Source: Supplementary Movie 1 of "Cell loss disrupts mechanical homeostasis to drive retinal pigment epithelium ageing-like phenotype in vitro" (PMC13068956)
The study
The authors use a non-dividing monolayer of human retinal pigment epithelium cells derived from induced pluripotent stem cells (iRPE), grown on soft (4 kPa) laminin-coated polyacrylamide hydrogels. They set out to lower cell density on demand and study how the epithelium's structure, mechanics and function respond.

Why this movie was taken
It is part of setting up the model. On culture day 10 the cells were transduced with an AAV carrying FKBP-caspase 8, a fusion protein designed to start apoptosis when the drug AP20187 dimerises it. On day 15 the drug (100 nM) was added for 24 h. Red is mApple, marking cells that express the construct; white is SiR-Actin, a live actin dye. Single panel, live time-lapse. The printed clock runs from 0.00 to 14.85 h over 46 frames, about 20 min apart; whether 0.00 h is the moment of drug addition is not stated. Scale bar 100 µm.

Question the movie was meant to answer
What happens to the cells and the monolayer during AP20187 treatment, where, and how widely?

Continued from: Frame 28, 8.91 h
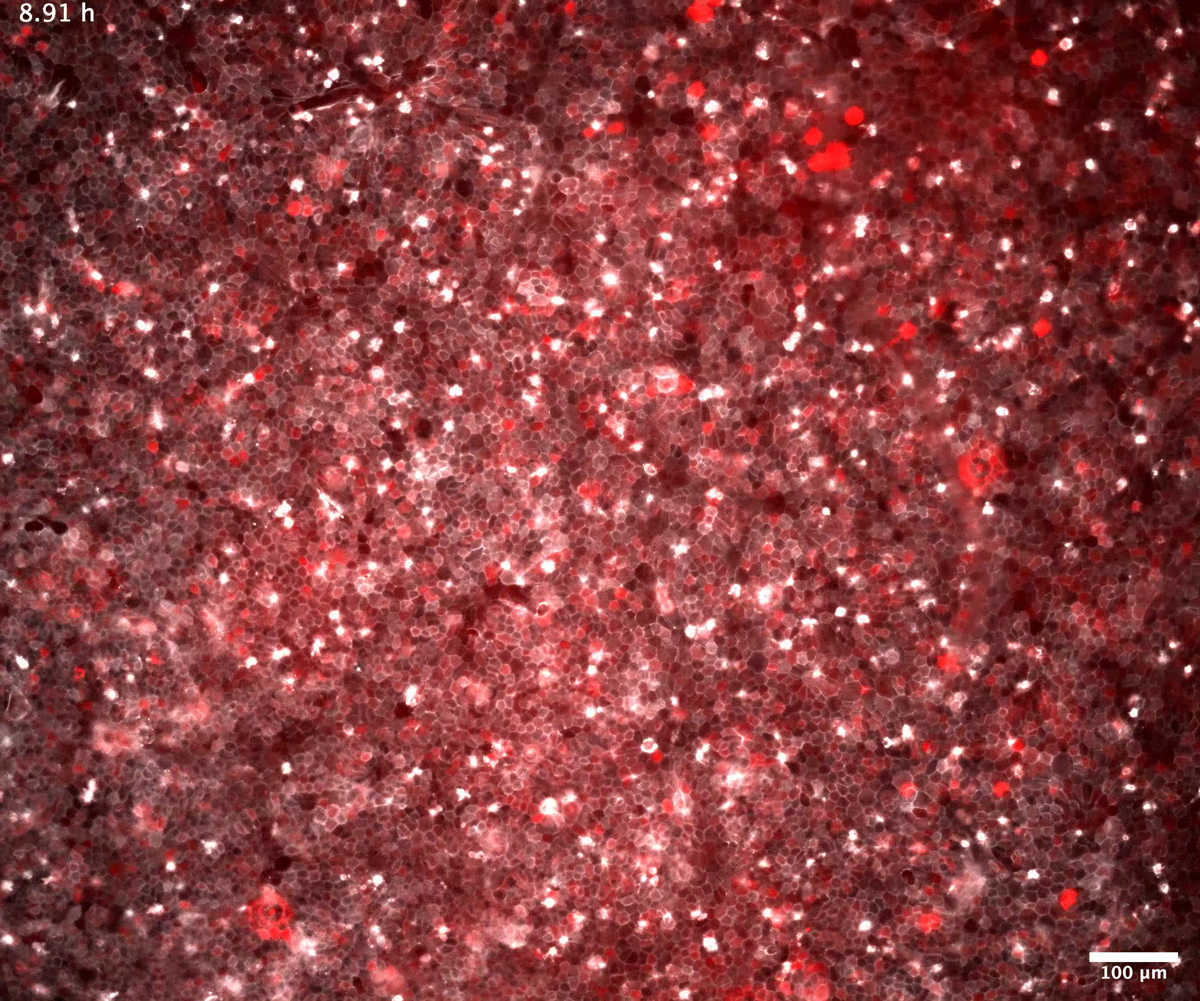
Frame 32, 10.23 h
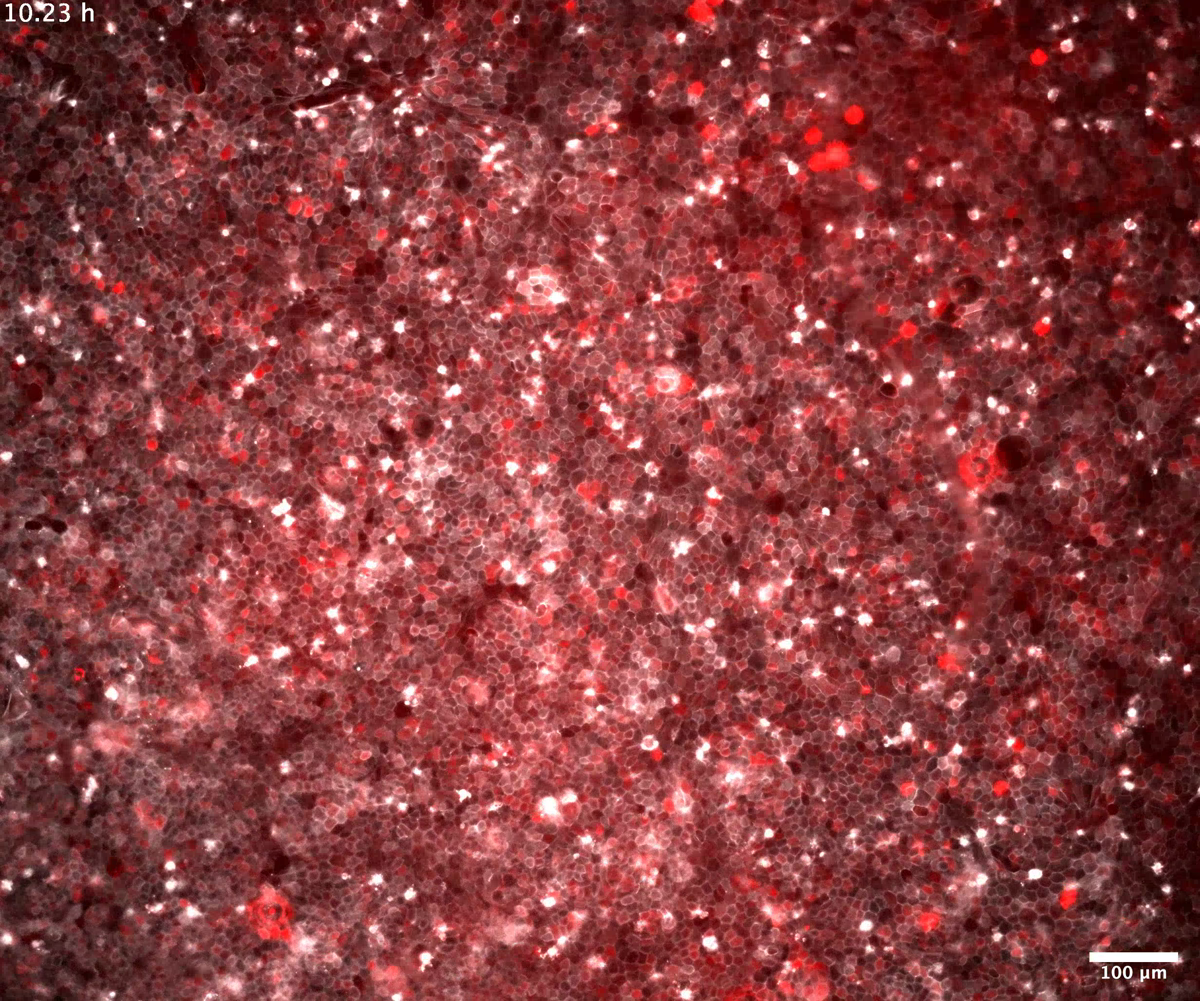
The sheet now loses a small group of cells together in at least one place, while still holding almost everywhere else. Beside the large mApple-bright disc, a faint dark patch at 8.91 h darkens and widens into a sharp, round area about 40 µm across by 10.23 h. An actin strand crosses it at 9.57 h, draws back into a bright fragment by 9.90 h and is gone by 10.23 h, as a last cell-cell connection would if it broke. The surrounding cells shift outward by less than 1 µm, so most of the widening comes from cells inside it disappearing and little from neighbours pulling back. Two smaller dark areas nearby also become larger or clearer. An opening in the sheet fits best, but a fluid-filled blister could lift cells out of focus in a similar shape; bare gel is not proven. No bright purse string surrounds the area.

The disc itself is probably not a rosette of strong expressers: its concentric bands and bright centre look like the defocused halo of an mApple-bright body off the focal plane, laid over ordinary cells.

Elsewhere, new bodies form at only about 50 per hour, and more dim or disappear than appear, so the total begins to fall. Small polygonal survivors stay joined between the bodies.

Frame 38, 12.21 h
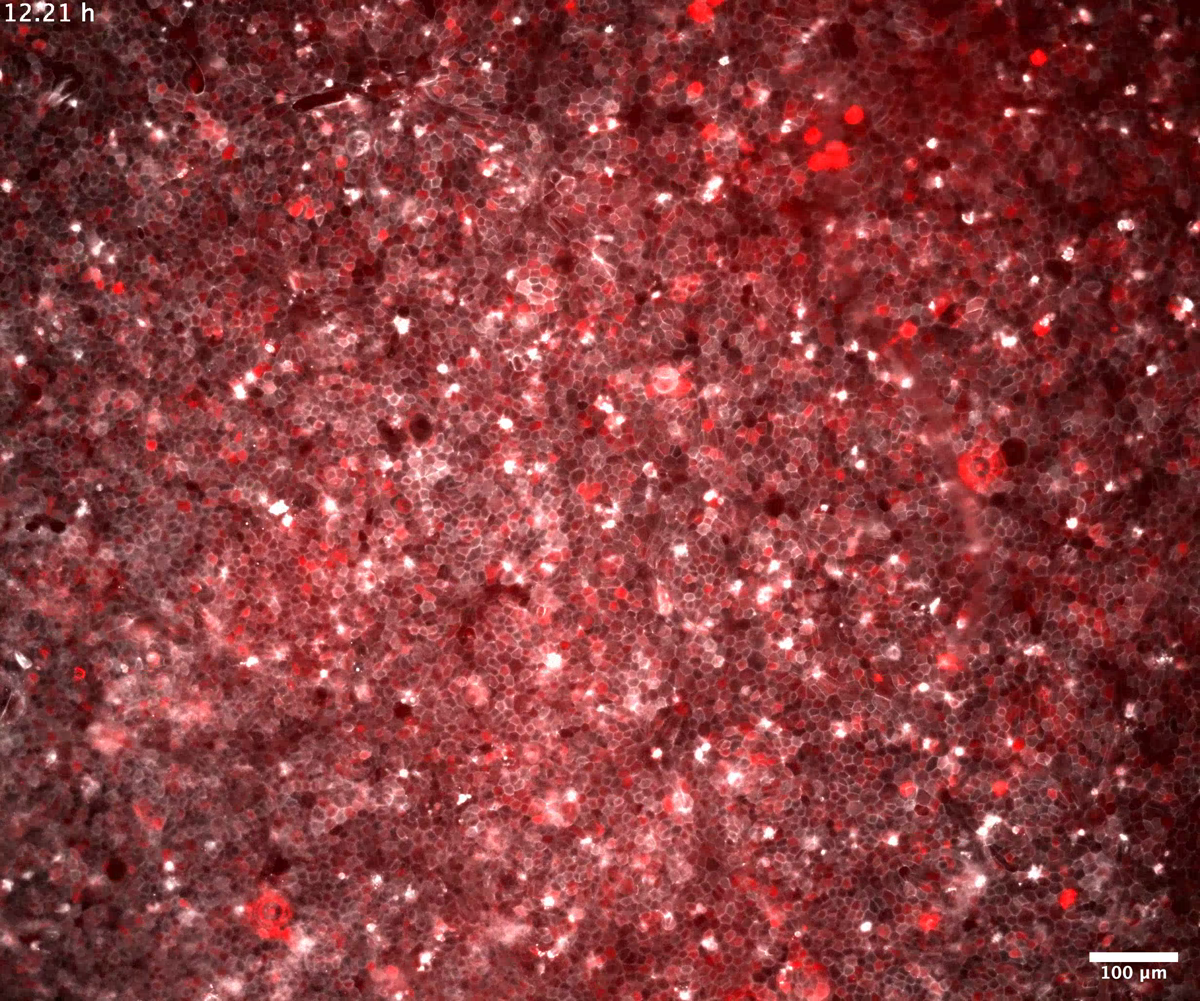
The balance has shifted from accumulation of dying cells to their removal. Across the sheet, SiR-Actin-bright bodies fall by about a third between 10.23 and 12.21 h, and sharply outlined polygonal cells occupy the cleared places. Borders stay bright, so bleaching alone does not explain the loss, though a focus change may contribute. New bodies form at under 40 per hour, well below the earlier peak, so killing itself has also slowed.

Some sites show how survivors take over. Below the large mApple-bright halo, one body shrinks to a point by 12.21 h and borders of the surrounding cells radiate from it like spokes, a rosette of neighbours drawn toward the place the dying cell held. Bodies could be shedding from the apical surface, losing their actin, or being engulfed; RPE is a professional phagocyte, but no uptake is visible here.

The large dark area beside the halo shrinks from about 40 to 30 µm as surrounding cells move inward by about 1 µm, so it is reversible, by neighbours closing in or a blister subsiding. Other dark spots persist, and one near the lower-left halo becomes distinct. The brightest mApple-positive clusters remain. Some survivors look large, but no sheet-wide increase in area is evident.

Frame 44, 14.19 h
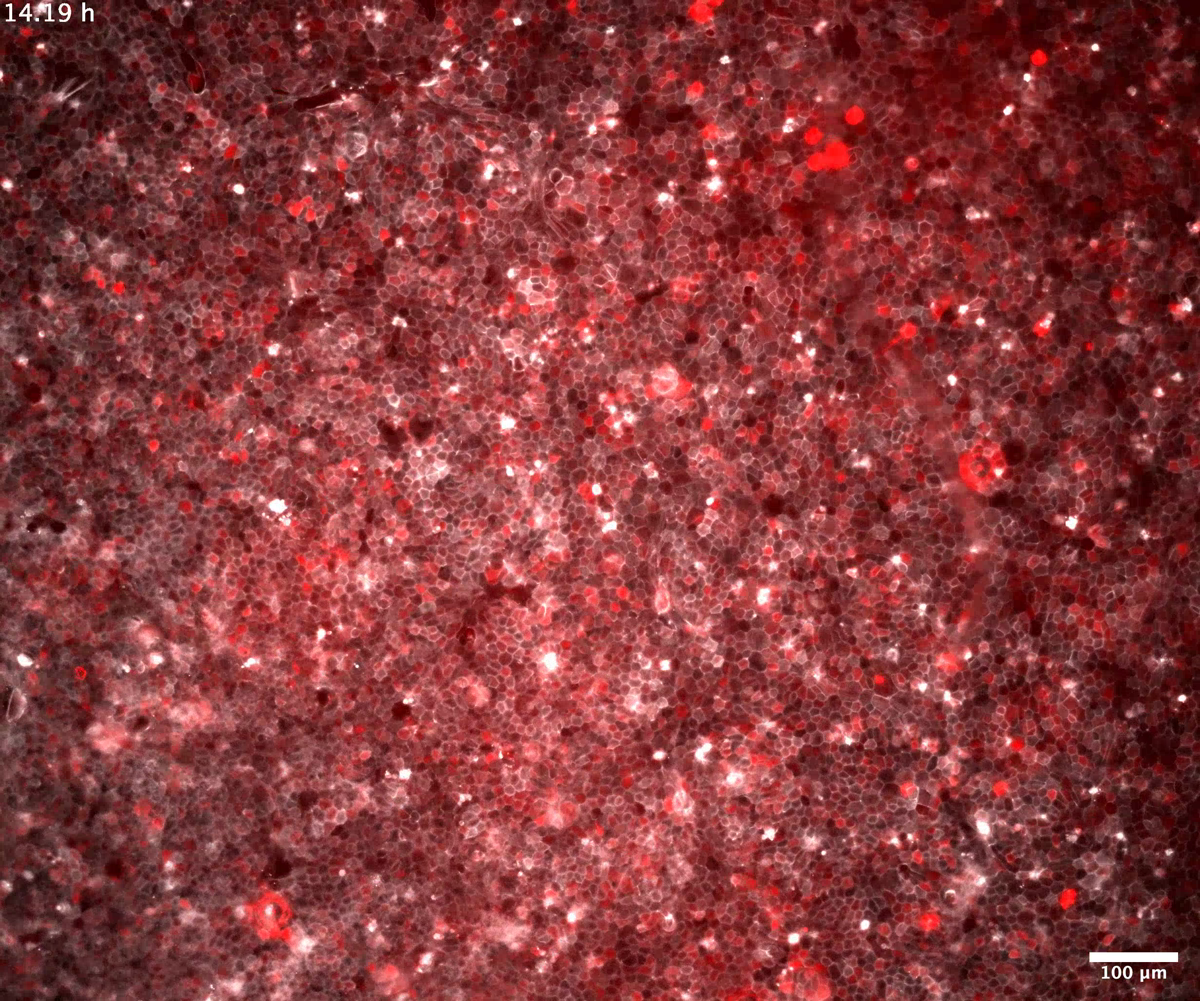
Clearance outpaces new death, and the survivors form an increasingly clean epithelium. SiR-Actin-bright bodies fall by another third by 14.19 h, while joined polygonal borders run through many of their former positions; about 20 new ones still form per hour, so killing has slowed but not stopped. One arises within the area of the large mApple-bright halo: a small actin ring at 13.86 h becomes a compact body by 14.19 h, so cells under the halo remain able to die. Left of centre, one bright pair stays compact until about 13.2 h, then blurs into a wider haze and is gone by 14.19 h. That favours remains lifting off the apical surface or breaking up, over slow engulfment in place, although a single focal plane cannot settle it.

Repair is uneven. The dark area beside the halo shrinks again, to about 25 µm, and a round dark spot left of centre becomes smaller and angular, as if neighbours are pressing in. Near the centre, a dark slit opens by 13.53 h exactly where a bright body has just left, so removal can briefly outrun closure.

Survivors have probably taken over the vacated area, but any enlargement is too small to see.

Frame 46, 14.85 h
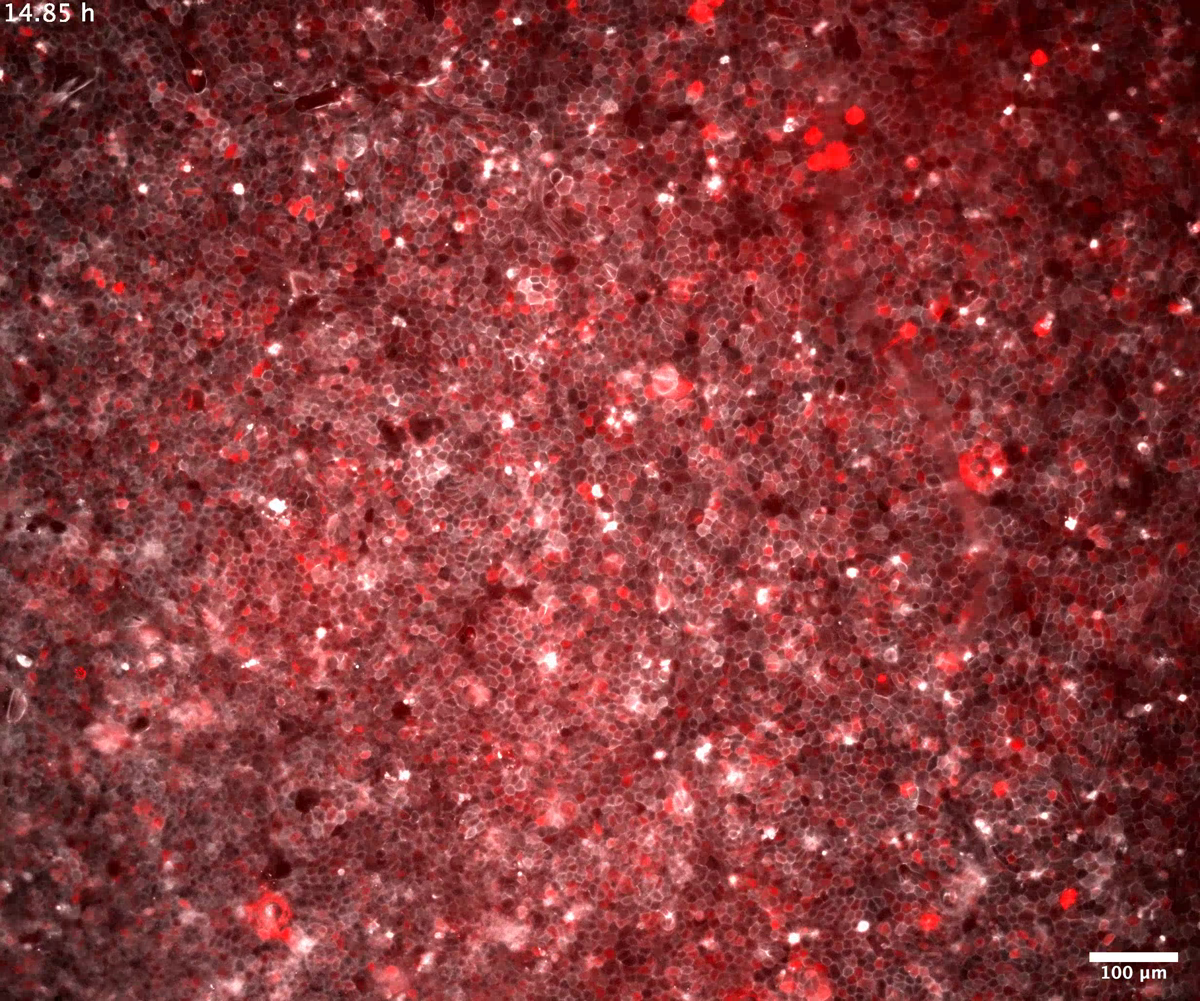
The epithelium ends the movie still losing single cells, but at a rate its neighbours can mostly absorb. A compact SiR-Actin-bright body appears between intact cells at upper left by 14.52 h and persists, and a few others arise elsewhere by 14.85 h, while several older bodies dim or vanish. Killing and clearance therefore still overlap, with no front.

Closure remains local and uneven. The dark slit near the centre shrinks to a small remnant within about 40 minutes, probably as neighbours draw together. A dark spot at lower left widens to almost two cells across by 14.52 h, and the angular pair left of centre does not close further.

Over nearly 15 h, at least 700 new bodies formed throughout the field, roughly one for every ten cells, yet joined polygonal borders persist almost everywhere. A loss of that size should enlarge survivors by only about a tenth, and outlined cells show no measurable increase, although changing contrast could hide one so small. Strong mApple expression favoured loss, most clearly in the first hours, so construct dose probably sets who dies and when. The clusters that never changed are exceptions and may not be intact epithelial cells.

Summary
Retinal pigment epithelium is a sealed, junction-bound sheet, and this non-dividing model must cover lost area mainly by rearranging or spreading survivors. AP20187 is designed to dimerise FKBP-caspase 8, so each expressing cell should die on its own schedule. The sheet is dense and quiet at 0.00-0.33 h. One bright mApple-positive cell rounds up and leaves by 1.65 h, with neighbours converging on its place. Cells contract into compact SiR-Actin-bright bodies from about 3 h, strong expressers first. New bodies form at roughly 100 per hour between about 4 and 7.6 h, evenly scattered without a front; the total plateaus at 8-9 h and then falls by more than half by 14.85 h. A body typically stays visible for about 4 h. Survivors close spaces meanwhile: one emptied actin ring narrows from about two cells wide at 7.59 h to nearly shut by 8.91 h. Closure is uneven, since a round dark area widens to about 40 µm by 10.23 h, then shrinks to under 25 µm. The movie ends with a largely continuous polygonal sheet and occasional new deaths.

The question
Largely. Apoptosis-like contraction and loss of single cells occur throughout the field, asynchronously, with at least 700 new bodies, roughly one per ten cells, while the monolayer stays mostly joined. The comparison of 0.00, 4.29 and 7.59 h shows the onset and spread; 12.21 and 14.85 h show clearance and continuity, and the frames between 7.59 and 8.91 h show ring closure. The early bias toward mApple-bright cells supports a construct-dependent cause, but the movie does not prove that the drug or caspase 8 caused the deaths: no untreated or construct-free control and no caspase marker is shown, and the time of drug addition is unknown. Extrusion direction and barrier function are not shown, and outlined cells show no measurable rise in area, although one of about a tenth could be missed.

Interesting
1. Strong expressers die first: about two thirds of bodies formed before 4.3 h arise at sites in the brightest tenth for mApple, falling to about a quarter later, against one in ten by chance. Fairly confident, though haze blurs scoring. Some of the brightest clusters never change and may be dead or off-plane material. Test with a caspase-3/7 reporter, a viability dye and z-stacks.

2. Actin rings are of two kinds. Small ones enclose a cell and turn into a compact body, often within about 20 minutes; a larger one surrounds an emptied site and closes over about an hour, suggesting a neighbours' purse string. Moderately confident, from few examples. Test with mosaic actin or myosin labelling to identify the ring's owner, and with ROCK or myosin inhibition.

3. Round dark areas open and shrink over hours: one early spot reaches almost 30 µm at 3.6 h and closes to about half that, and a later one loses a crossing actin strand as it widens. They are probably transient gaps, but fluid-filled blisters are possible. The reversal is clear but its nature is not. Test with z-stacks, a membrane label, a fluorescent dextran and ion-transport inhibitors.

